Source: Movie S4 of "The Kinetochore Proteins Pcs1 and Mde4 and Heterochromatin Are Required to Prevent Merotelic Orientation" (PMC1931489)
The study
The authors work with fission yeast (Schizosaccharomyces pombe), whose kinetochores each bind several microtubules. They ask how the kinetochore proteins Pcs1 and Mde4, and the heterochromatin flanking the centromere, contribute to kinetochore attachment and chromosome segregation, using deletion mutants, fixed-cell staining and live imaging.

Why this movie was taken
It is one of several live recordings of kinetochores in wild-type, pcs1Δ and clr4Δ cells. This one is clr4Δ: the cells lack Clr4, which is needed for centromeric heterochromatin (without it the outer centromeres cannot recruit the HP1-like protein Swi6). The cells express Nuf2-GFP, a tagged kinetochore protein, so bright spots report kinetochores; DNA, microtubules and cell outlines are not labelled. Single greyscale panel, 32 frames, 230 by 170 pixels. No clock or scale bar is visible in the frames supplied, and the frame interval and pixel size are not given in the text available.

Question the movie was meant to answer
How do Nuf2-GFP-marked kinetochores move, and what shapes do they take over time, in dividing cells without Clr4?

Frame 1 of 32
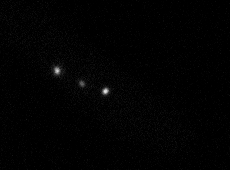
Fission yeast has only three chromosomes, and each kinetochore binds roughly two to four microtubules. Nuf2 belongs to the Ndc80 complex, which grips those microtubule ends, so Nuf2-GFP follows the attachment sites themselves. Normally sister kinetochores attach to opposite spindle poles. Once cohesion is cut, three kinetochores move to each pole and cluster there while the spindle elongates. A kinetochore with several binding sites can also be captured from both poles at once (merotely), and it is then pulled both ways. Pericentromeric heterochromatin, built through Clr4 and Swi6, is known to enrich cohesin and is thought to help keep each kinetochore facing one pole; this cell lacks it.

The cell already appears to be in anaphase, with its kinetochores divided into two bright clusters, probably near the poles of the unlabelled spindle. One fainter Nuf2 focus remains about midway between them, close to their axis. Its lower signal suits one or a few kinetochores left behind, probably a lagging chromatid held by microtubules from both poles. A single frame cannot exclude an unseparated sister pair in late metaphase, or a kinetochore simply late in moving. The focus is compact, with no obvious stretching along the axis, so whether it is under opposing pull is still open.

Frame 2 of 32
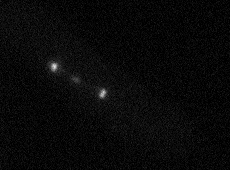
The lagging kinetochore remains between the two groups, and its Nuf2 signal has become fainter and more spread out, drawn slightly along the line joining them. Opposing pull on one merotelic kinetochore would do this, by separating microtubule-binding sites that are normally packed together and so thinning the Nuf2-GFP over a longer patch. Drift out of focus, or movement during the exposure, could also blur and dim it, so stretching is only suggested so far.

The focus has also moved from slightly nearer one polar cluster to slightly nearer the other, as expected if the balance of pull between microtubules from the two poles shifts. The clusters themselves are only about 5% farther apart and their axis has tilted a little, so any spindle elongation over this interval is small. One cluster now looks elongated across the axis, perhaps because its kinetochores are not all tightly gathered at the pole.

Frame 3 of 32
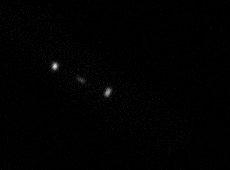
The lagging kinetochore now looks more convincingly stretched along the spindle axis: its Nuf2 patch is nearly twice as long as it is wide. Defocus would have spread it in all directions, and movement of the whole spindle would have smeared the polar clusters the same way, yet one is nearly round and the other is elongated across the axis. Opposing pull on a merotelic kinetochore is therefore the likelier reading, although the kinetochore's own movement during the exposure, or two closely spaced kinetochores, could look similar.

The polar clusters have separated by roughly another 6%, a second step in the same direction that fits slow anaphase spindle elongation. The lagging kinetochore has kept its distance from one cluster while the other has moved away, bringing it to the midpoint. Probably its microtubules toward that second pole lengthened as the spindle grew, so it stayed attached without being carried to either pole. The crosswise cluster has kept its shape, suggesting its kinetochores really are spread side by side.

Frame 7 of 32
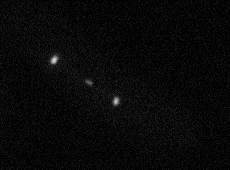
The spindle is in steady anaphase elongation, and the lagging kinetochore is neither released nor drawn in to a pole. The polar clusters separate at every step and end about a quarter farther apart, which weakens the late-metaphase alternative. The kinetochore shifted early to slightly beyond the midpoint, then held there, about 55% of the way along, while its distance to both clusters grew. Its attachments to both poles therefore probably lengthen as the spindle grows, by tubulin addition at microtubule ends, with opposing pulls roughly balanced.

Its Nuf2 patch stays elongated near the spindle axis, though without lengthening progressively. Such persistence makes chance movement during exposure less likely and supports sustained merotelic tension, but two close kinetochores remain possible.

The crosswise cluster is now less elongated, while the other has become so; I read too much into that shape earlier, since pole-cluster shape clearly varies with kinetochore arrangement or focus.

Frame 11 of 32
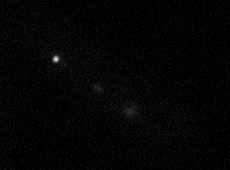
The spindle keeps elongating at a steady pace, carrying the polar clusters about another 22% apart in projection, while the merotelic candidate stays stranded between them. Its distance to both clusters grows, leaving it about 57% of the way along, so microtubules toward both poles probably still lengthen under nearly balanced pull.

Midway through the interval, the lagging kinetochore's Nuf2 patch becomes longer and uneven, with a brighter end facing the nearer cluster and a fainter tail toward the other. Unequal numbers of binding sites held from each pole could produce this; two unequal kinetochores remain possible.

That nearer cluster then fades into a broad halo while the opposite one stays compact and bright. This is most simply that end of the spindle tilting out of focus, not kinetochores dispersing or losing Nuf2, so true spindle length is probably underestimated. The lagging kinetochore's final dimming may be partly defocus too, and cannot be read as further stretching.

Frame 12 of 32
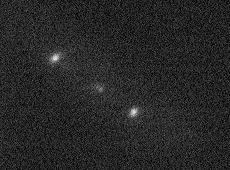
The polar kinetochores had not dispersed or lost Nuf2. The cluster nearer the laggard, a broad halo one frame ago, is compact again and about as bright as its partner, which kinetochores scattering and regrouping within one frame would hardly achieve, so the earlier fading was defocus. The raised background grain suggests the display was rescaled, so brightness cannot be compared between these frames, only within each one.

The spindle is still elongating, with the clusters roughly 5% farther apart, although the halo's uncertain centre makes that step approximate. The lagging kinetochore remains about 56% of the way along, drawn in to neither pole. Its Nuf2 patch is still diffuse and uneven, with the brighter end facing the nearer cluster and a weak tail toward the other. That persistence fits unequal merotelic attachment, but noise prevents distinguishing one stretched kinetochore from two.

Both polar clusters are now slightly elongated in the same direction, across the spindle, which hints at a shared optical cause rather than kinetochore arrangement.

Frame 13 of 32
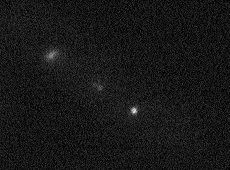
The spindle lengthens by another 4% or so in projection. Nearly all of that gain lies between the lagging kinetochore and the farther polar cluster, while its distance to the nearer one barely changes. Its microtubules toward the far pole therefore probably lengthened while those toward the near pole held their length, leaving it about 57% of the way along. A single step this small cannot show a lasting shift in the balance of pull.

Now the far cluster is the dim, broad one and the near cluster is compact, the reverse of two frames ago. A tilted spindle with its ends at different depths explains this better than Nuf2 loss. The blurred cluster is still drawn out across the spindle, while the sharp one is round, strengthening the optical explanation for that shape.

The laggard, by contrast, keeps its brighter near end and weak far tail along the spindle axis. The same blur would not produce that, so merotelic stretching gains support, though two close kinetochores remain possible.

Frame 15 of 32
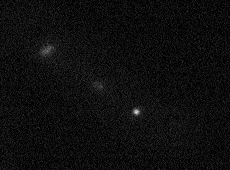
The spindle keeps lengthening, with its polar clusters about 9% farther apart, and the lagging kinetochore is still drawn in to neither pole. The gap to the nearer cluster now grows by roughly 5–7%, so microtubules on that side probably lengthen a little too. The far-side gap grows by about 10–12%, at least twice as much in absolute terms, leaving the kinetochore about 58% of the way along. The one-sided growth of the last step is therefore weaker but not gone, as expected if both sets of microtubules lengthen under nearly balanced pull and those to the far pole lengthen faster. The far cluster is too blurred to place its centre exactly, so the split is approximate.

The laggard's Nuf2 patch is now fainter and more diffuse, still slightly drawn out along the spindle, but the contrast between brighter end and weak tail has softened. That could mean its binding sites are spreading further. However, the far cluster stays blurred while the near one stays sharp, so on a tilted spindle the laggard between them is probably partly out of focus too. Neither further stretching nor Nuf2 loss can be claimed, and two close kinetochores remain possible.

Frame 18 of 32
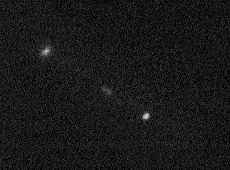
The lagging kinetochore now keeps its distance from the nearer pole while the spindle lengthens another 10% or so. Almost all the new length appears on the far side, step after step, leaving the kinetochore about 61% of the way along. Far-side growth, already the larger share at frame 15, is now nearly the whole of it, so microtubules toward the far pole probably lengthen while those toward the near pole hold steady. If more of its binding sites are held from the near side, the pull would be unequal in that direction.

Midway through, with both polar clusters sharp, its Nuf2 patch resolves into two joined foci along the spindle, the brighter facing the near pole, before blurring again. That fits one merotelic kinetochore whose binding sites are split unequally between the poles. Two kinetochores remain possible, but free ones pulled to opposite poles should part, and these stay together, suggesting a physical link. The far cluster's brief sharpening again argues against Nuf2 loss there.

As that end sharpens, one very faint spot also shows about a fifth of the way in from the far pole. It could be another kinetochore trailing its cluster, but it is distinct in a single frame only.

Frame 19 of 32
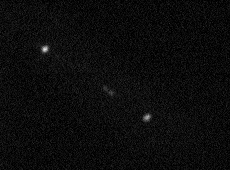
The lagging kinetochore is now probably held by two separated groups of microtubule-binding sites: its Nuf2 patch resolves into two weak foci along the spindle, with only a faint bridge between them. The focus nearer the closer pole is still slightly brighter. That fits a merotelic kinetochore pulled apart into unequal parts. The dip between the foci looks clearer than before, but focus has also changed (the far polar cluster is sharp again and the near one softer), and the signal is close to the noise, so greater stretching cannot be claimed. Two linked kinetochores remain possible.

The spindle lengthens by about 3%, and again nearly all the gain lies toward the far pole, leaving the laggard about 62% of the way along. A fourth step in this pattern strengthens the case that its microtubules to the near pole hold their length while those to the far pole grow. The far cluster's recovery again argues against Nuf2 loss there.

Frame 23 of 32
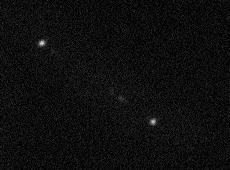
The lagging kinetochore's two Nuf2 foci are being drawn apart: their spacing grows from about 6% to 9% of spindle length, mostly in the first half of the interval, and no clear bridge remains at the end. Both polar clusters stay sharp, so defocus is a poor explanation, although the weaker focus is close to the noise.

The separation is lopsided. Through frame 22 the brighter focus cuts its gap to the near pole by almost a fifth, while the weaker one approaches much less. Near-side microtubules therefore probably shortened for a time rather than holding their length, while those to the far pole kept growing as the spindle lengthened another 11% in all. In the last step both foci fall back from the near pole by similar amounts, and nearly half of the brighter one's advance is lost. The shortening was therefore brief and has probably switched to growth. Joint retreat at constant spacing fits two parts of one merotelic kinetochore, with most binding sites held from the near side, although the wider gap also keeps alive two kinetochores parting slowly.

A very faint spot recurs just inside the far pole, about a tenth of the way along, possibly another kinetochore trailing behind its cluster.

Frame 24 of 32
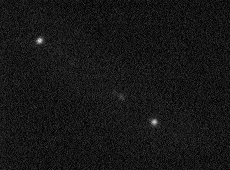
The lagging kinetochore's two Nuf2 foci have come closer together: their spacing falls from about 9% to 5–6% of spindle length, mostly because the weaker focus moves toward the brighter one. Two independent kinetochores pulled to opposite poles would be expected to keep parting, so this favours the parts of one merotelic kinetochore joined by an elastic link, probably centromeric chromatin recoiling as the far-side pull eases. The drop is larger than noise alone should give, but the weaker focus is faint and this is one step, so recoil is tentative.

The spindle still lengthens by about 3%. The brighter focus keeps its relative place, about 71% of the way from the far pole, and lies slightly farther from the near pole, continuing the retreat that began one frame ago. Near-side microtubules therefore still appear to be growing slightly rather than shortening.

The very faint spot inside the far pole is no longer distinguishable there, weakening the idea of another kinetochore trailing its cluster.

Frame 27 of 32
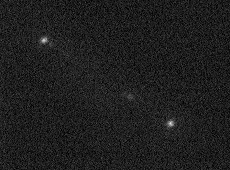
The merotelic candidate continues to be left behind by its nearer pole. The spindle lengthens about 8%, but the gap on that side grows nearly 20% and the far-side gap only about 3%, so the kinetochore slips from about 71% to 68% of the way from the far pole. The retreat that began at frame 23 is thus sustained over several steps. Near-side microtubules are probably lengthening while far-side ones nearly hold their length, the opposite of the pattern around frames 16–22.

The Nuf2 signal first forms a continuous band along the spindle, brighter at its near end, then contracts to a compact focus, ending with only a weak tail. Contraction while the poles keep separating strengthens the idea of one elastic kinetochore relaxing as pull eases, rather than two kinetochores parting, although the weaker part could be lost in noise.

A faint spot reappears beside the far cluster at the end, reviving a trailing kinetochore there as a possibility, on weak evidence.

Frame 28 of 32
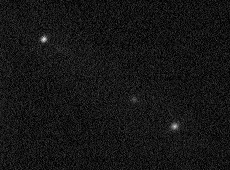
The lagging kinetochore is again travelling with its nearer pole. The spindle lengthens by nearly 4%, and essentially all of that gain lies on the far side, while the near-side gap is unchanged, so the kinetochore moves from about 68% back to 69% of the way from the far pole. The retreat from the near pole seen since frame 23 has therefore paused. Its microtubules to the near pole probably held their length while any to the far pole grew.

Its Nuf2 signal is now one small, nearly round focus with no detectable tail. This continues the contraction and fits one merotelic kinetochore relaxing. It could also mean the far-side attachment has let go, but then near-side pull should soon close the gap, and it has not yet. A weak second part hidden in noise is also possible.

The compact spot beside the far cluster is gone, but a weak, broad patch, drawn out along the spindle, lies about 12% of the way in from that pole. It stands above the background, so a trailing kinetochore there stays possible; its changing place and shape from frame to frame leave its identity open.

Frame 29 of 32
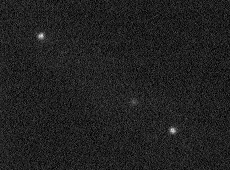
The lagging kinetochore travels with its nearer pole for a second step, still without being drawn in. The spindle lengthens by about 3%, and essentially all of that appears on the far side: the far gap grows about 5% while the near gap stays constant, placing the kinetochore about 70% of the way from the far pole. Microtubules to the near pole therefore probably hold their length, while any still reaching the far pole grow.

Its Nuf2 signal remains one small, round focus without a clear tail, so relaxation of a merotelic kinetochore still fits. Release from the far pole also remains possible, but it would require near-side microtubules that are not shortening, because the gap has again failed to close. The kinetochore stays on the spindle axis as that axis tilts slightly, consistent with continued attachment to at least one pole.

Both polar clusters stay compact, and nothing beside the far one stands out clearly from background.

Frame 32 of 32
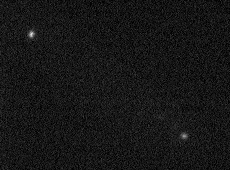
The lagging kinetochore is finally being drawn toward its nearer pole. Its gap to that pole is still unchanged at frame 30, then closes by almost a fifth by frame 31, taking the kinetochore from about 71% to 77% of the way from the far pole. The spindle meanwhile lengthens about 13% in all, in steps nearly twice as long as early in the movie, at least in projection. Near-side microtubules therefore probably switch from holding their length to shortening. The preceding contraction and this abrupt shift suggest that far-side attachment was lost or strongly weakened, a possibility I left open at frame 29, though a changed balance of pull could also do it.

In the last frame, the single Nuf2 focus is replaced by two faint patches, at about 84% and 93% of the way along, both weak but above the background. The near cluster also dims, by about the same fraction as the laggard's total signal, so defocus probably contributes and Nuf2 loss cannot be claimed. Defocus alone should not make two patches. Renewed stretching of a kinetochore still held from both sides, or two kinetochores, could, and either would weaken the idea of full release. The movie ends without showing the signal join the near cluster, so its final destination is probable but unseen.

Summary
Each fission yeast kinetochore binds several microtubules, so one can be caught from both poles (merotely) and left behind in anaphase. This clr4Δ cell is apparently already in anaphase at frame 1, with two Nuf2-GFP clusters, probably near the poles, and one fainter kinetochore between them. The clusters separate about 3.5-fold in projection by frame 32, so the lagging kinetochore does not stop spindle elongation.

From frame 4 to 15 it stays about 56–58% of the way from the far pole, probably because microtubules toward both poles lengthen. It then shifts toward the nearer pole, its brighter part reaching about 71–73% at frames 21–22, and falls back from that pole until frame 27, to 68%. Its signal elongates from frame 2, resolves into two foci from about frame 16, which are farthest apart at 21–23, re-approaches at 24 and is compact by 28. At frame 31 it moves poleward; at 32 two faint patches replace it, and the movie ends before it visibly joins a cluster. Several episodes of cluster fading were defocus. A very faint spot comes and goes inside the far pole (for example frames 16, 20, 21, 23 and 27), of uncertain identity.

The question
Partly answered. In this cell most kinetochores sit in compact polar clusters that separate throughout, while one lags between them. The laggard changes from a round focus (frame 1) to an axially elongated patch (2–15), two foci (about 16–24) and a round focus again (28–31), then two faint patches (32). Stretching along the spindle, followed by contraction, fits merotelic attachment better than simple delay. Microtubules are unlabelled and the weaker focus is near noise, however, so two linked kinetochores are not excluded. The study's wild-type recording shows only two compact clusters once they separate, and another clr4Δ recording shows a laggard that also resolves into two close foci. A few cells cannot show how often this happens, or that losing Clr4 causes it.

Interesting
The two Nuf2 foci part by frame 21, retreat together at 23 and re-approach at 24, while the spindle still elongates. Centromeric chromatin may act as an elastic link between binding sites. Confidence is moderate to low; fast three-dimensional imaging with one marked centromere would distinguish one kinetochore from two, and cohesin or condensin mutants could test the link.

The laggard moves poleward only after a long delay, at frame 31. Loss of far-side attachment could release it, but the two faint patches at frame 32 may instead mean renewed stretching. Confidence is low; labelled microtubules, laser cutting on one side, or inhibiting Aurora kinase late in anaphase could test this.

The poles separate steadily at first, about a quarter more slowly over frames 16–22, while the foci are parting, then recover and speed up after frame 27 to nearly twice the early pace. A merotelic kinetochore may act as a weak brake that eases. The other clr4Δ recording, whose laggard persists to the end, shows no such late speed-up. Spindle tilt or uneven frame intervals could mimic this, so confidence is low; three-dimensional spindle lengths in clr4Δ cells with and without laggards would tell.

